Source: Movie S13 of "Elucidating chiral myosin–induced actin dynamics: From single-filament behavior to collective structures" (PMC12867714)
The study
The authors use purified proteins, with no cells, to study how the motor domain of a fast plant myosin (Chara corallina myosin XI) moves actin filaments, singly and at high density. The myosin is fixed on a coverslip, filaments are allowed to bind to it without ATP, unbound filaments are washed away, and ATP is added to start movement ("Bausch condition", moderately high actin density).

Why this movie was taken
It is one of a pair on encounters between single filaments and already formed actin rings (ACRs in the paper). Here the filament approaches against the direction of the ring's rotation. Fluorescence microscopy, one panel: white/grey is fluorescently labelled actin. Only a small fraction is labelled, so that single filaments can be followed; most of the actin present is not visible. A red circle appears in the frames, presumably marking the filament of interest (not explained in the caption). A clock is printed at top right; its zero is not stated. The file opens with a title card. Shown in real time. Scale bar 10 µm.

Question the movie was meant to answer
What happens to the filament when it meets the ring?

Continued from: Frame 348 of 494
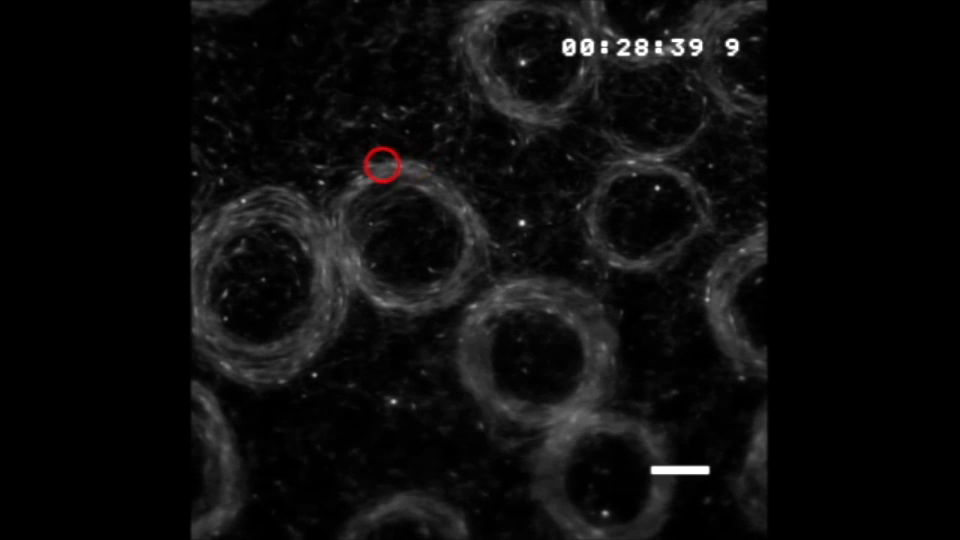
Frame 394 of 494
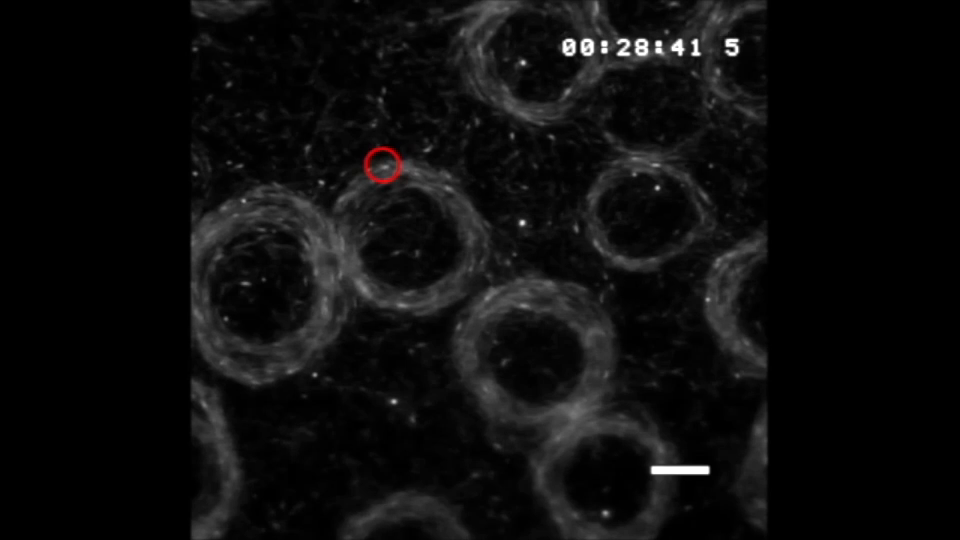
The marked filament probably passes a second oncoming filament. It first glides from the trailing side of the stationary circle toward its centre along the outer edge. A brighter labelled segment then enters from the opposite side and moves clockwise, and the two overlap a little over halfway through. Only the bright one is clear afterwards: over the last half second it lies along the rim and travels back toward the trailing side. It is a member of the ring's flow, not the marked filament. The marked filament is hard to see after the overlap, but the line it was on leads to the circle's leading edge by the end, at close to 3 µm/s.

Opposing filaments thus share this rim and slip past one another without visible buckling, breakage or a turn into the ring's centre. The marked ring keeps its radius and place, so counter-running filaments are tolerated within a stable flow.

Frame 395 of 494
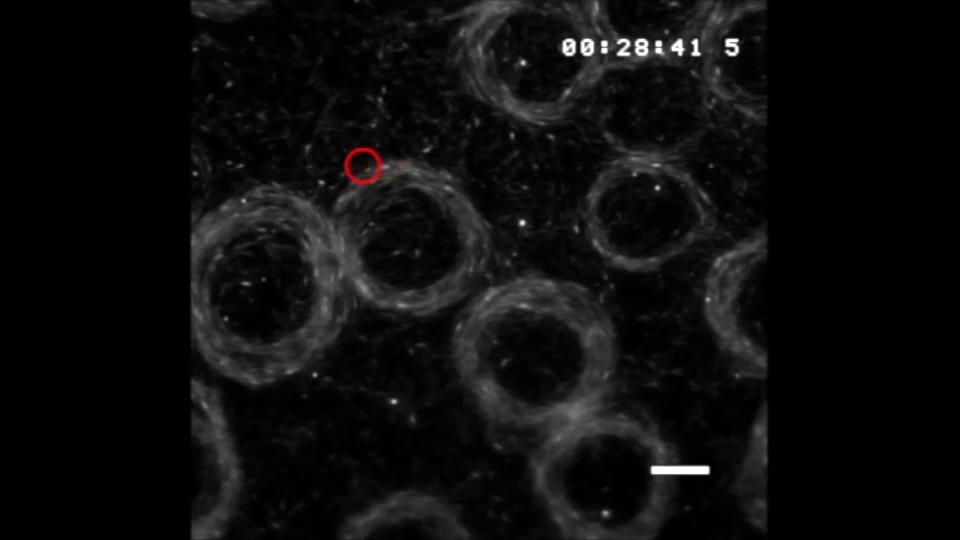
The marked filament has reached the place where the rim bends away, and may be starting to leave the ring. The actin itself has not visibly moved, since the clock is unchanged and the labelled segments keep their places. The authors' marker steps about 3.3 µm in nearly a straight line, so its centre now lies slightly outside the band. The faint speck near the rim inside the circle fits the marked filament's line and timing; the bright segment left just behind the circle is the clockwise ring member it met.

A filament that has met at least two oncoming neighbours and still arrives here on time has neither been captured by the clockwise flow nor reversed. Whether it now follows the rim or runs straight off it should tell how strongly the outer actin guides it.

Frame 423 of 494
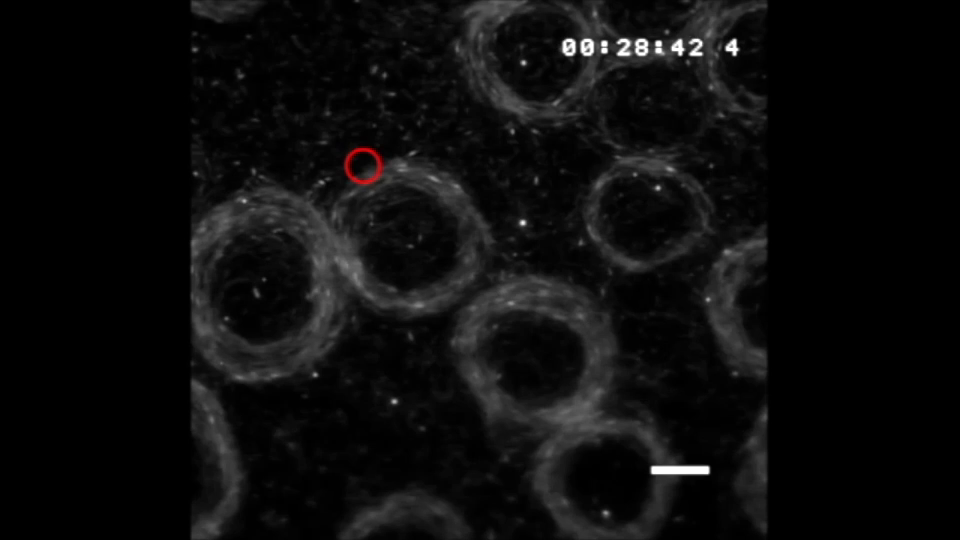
The marked filament continues along the outer edge toward the point where the ring curves away. During this 0.9 s the marker stays still, and the faint segment at the circle's ring-facing edge glides about 2.7 µm, again at close to 3 µm/s. It is still at the band's outer margin by the end. Another short, bright segment in the gap ahead is a different object: it has stayed in one place since the recording opened, so it is probably actin stuck to the glass.

The ring's own rotation shows where it touches its neighbour. A brighter patch of actin shifts a few micrometres along the contact, toward the marked shoulder, which is clockwise and against the filament's travel. The lower part of the marked ring flows clockwise too, at about 3 µm/s. The ring's circumference and width otherwise hold, so the flow remains undisturbed.

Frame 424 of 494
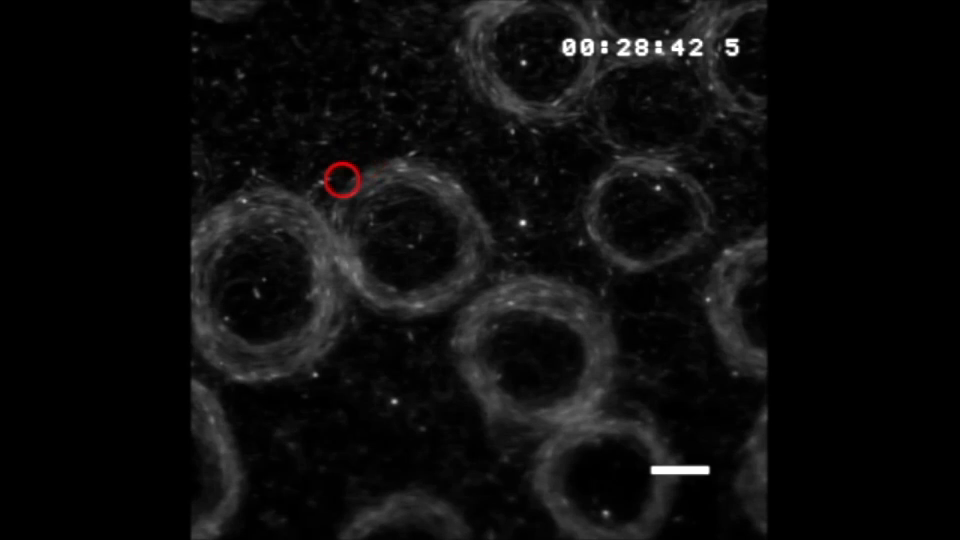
The marked filament is coming off the ring's shoulder into the notch between the two touching rings. The actin has barely moved in this 0.1 s, but the authors' marker steps about 4.6 µm into the notch. A faint segment on its ring-facing side is the marked filament, right at the outer margin of the band.

Its path since meeting the ring has bent counterclockwise with the rim. Single filaments driven by this motor domain curve clockwise according to the authors, so the motor's own bias has the wrong sign to explain the bend; guidance by the ring's outer actin is more likely. The stationary segment in the gap touches the circle's leading edge and should not be mistaken for the marked filament.

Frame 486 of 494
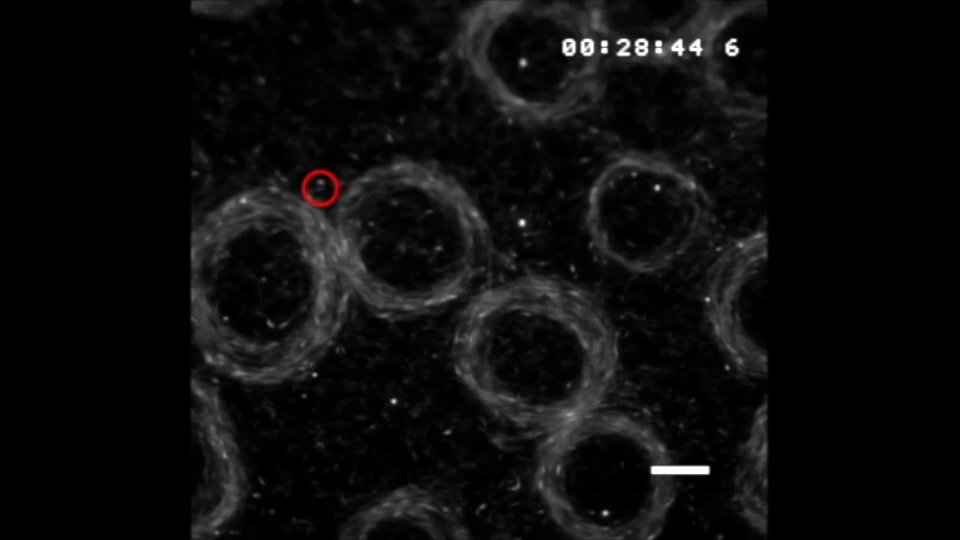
The marked filament comes clear of the ring's dense band without being captured or turned back. In the first 0.8 s it glides about 2.4 µm, still at close to 3 µm/s, from the rim into the gap, where it stands alone as a thin segment pointing toward the neighbouring ring. Myosins thus carry it onward along its heading once the rim curves away.

After that it is lost. The authors' marker makes two more steps of about 2 µm toward the neighbouring ring, but no moving segment can be followed into it. The distinct spot now inside the marker is the stuck one that has lain in the gap from the start, so it says nothing about the filament's fate.

The marked ring keeps its radius while a few filaments splay from its lower flank late on. The small, sparse ring grows more irregular and frays on one side, whereas the dense rings hold their form.

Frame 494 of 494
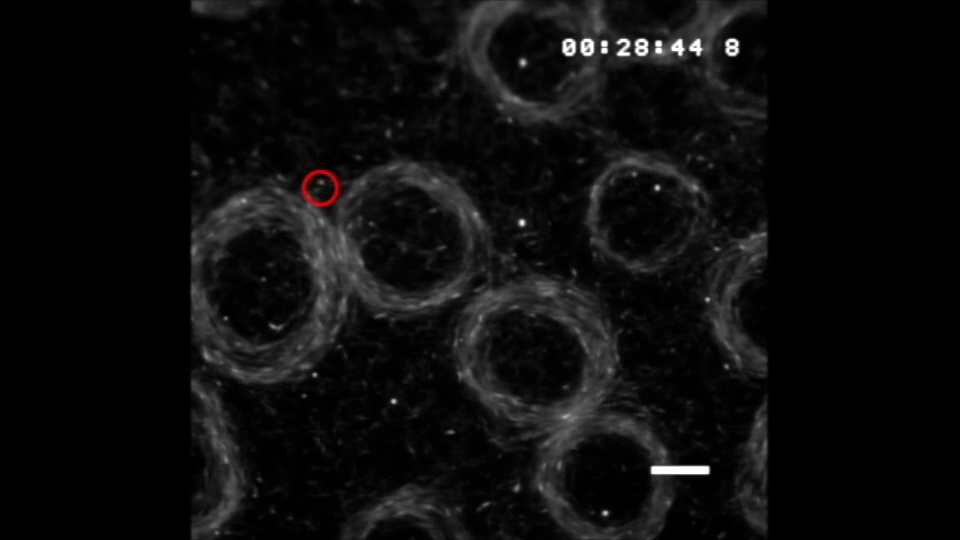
The recording ends about 1.5 s after the marked filament was last clear in the gap, and this last 0.2 s brings no visible change there. The spot inside the authors' marker stays put, as it has throughout, so it is probably actin stuck to the glass and not the filament. Whether the filament goes on to join the neighbouring ring or passes it is not shown.

The small, sparse ring stays frayed at one side, with a few filaments lying off its curve, while the dense rings keep their form. Its myosins are probably driving filaments off the curve there, with too few neighbours to guide them back.

Overall, the filament ran along the ring's outer margin against the main flow, passed oncoming ring filaments at close to 3 µm/s, and came off where the rim curved away. It was neither turned around into the clockwise flow nor visibly slowed, and the ring was undisturbed.

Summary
Surface-fixed *Chara* myosin XI motor domains use ATP to propel actin filaments. At this density, the filaments form bands that close into rings. After title cards, the recording opens at about 28:34 (frame 182) with the rings already established. Their labelled filaments are far shorter than the circumference and circulate while the dense rings hold place and radius. The main flow is clockwise at about 3 µm/s in the marked ring's lower part and in its neighbours, but the marked ring's upper outer rim also carries labelled filaments running the other way.

The marked filament starts just outside one ring, reaches its outer edge within about a second (frames 205–230) and then follows the rim counterclockwise. It comes off the shoulder and is last clear in the notch beside the neighbouring ring at about 28:43.2 (frame 447). Over this path of roughly 25 µm its speed stays near 2.9 µm/s, like that of the ring filaments and somewhat below the 4.7 µm/s reported for this motor domain (PMC8872768). The authors' marker jumps in steps ahead of the filament, which itself moves smoothly. The marked ring is not visibly disrupted.

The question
The movie largely answers this. The filament is not turned around to join the clockwise flow. It runs against that flow along the ring's outer margin, keeps its speed, and probably passes two oncoming labelled filaments (around frames 313–322 and 372–380) without visible buckling or breakage. It then leaves along its heading where the rim curves away (frames 424–447). The ring keeps its form. Its path bends with the rim, opposite to the motor's clockwise bias as the authors describe it, so the outer actin probably guides it while its motors keep pushing.

Limits remain. The filament is faint and briefly lost at each crossing, so an exchange of identity there cannot be fully excluded, although the steady speed argues against it. After frame 447 it cannot be followed; the spot inside the last marker is stationary actin present from the start (frames 182–494).

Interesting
1. The marked ring carries counter-running filaments: at least two labelled ones run ahead of the marked filament along the upper outer rim, also near 3 µm/s (frames 182–420), while the lower part flows mainly clockwise. The authors' caption to a related movie puts such filaments at about 10% in one ring. Opposing filaments may persist in an outer lane because side-by-side contacts deflect them little. Confidence in the tracks is high; the explanation is a guess. Map direction against radius in whole rings with sparse bright labels.

2. Touching rings remain distinct throughout although they turn the same way, so their main streams oppose at the contact, which could prevent fusion. Their separation and shared clockwise rotation are clear; the cause is a guess. Track sparse, brightly labelled filaments in both rings, ideally with marked ends to show polarity, and compare any contacts between oppositely rotating rings.

3. The sparse ring beside the uppermost one dims strongly, mostly late, and the small ring becomes irregular (frames 252, 424, 494), while dense rings persist. Rings may need enough filaments to guide strays back. Confidence is low to moderate, because the uppermost ring also dims by about a quarter, so bleaching or focus contributes. Vary actin density and measure ring lifetime with low-bleaching imaging.

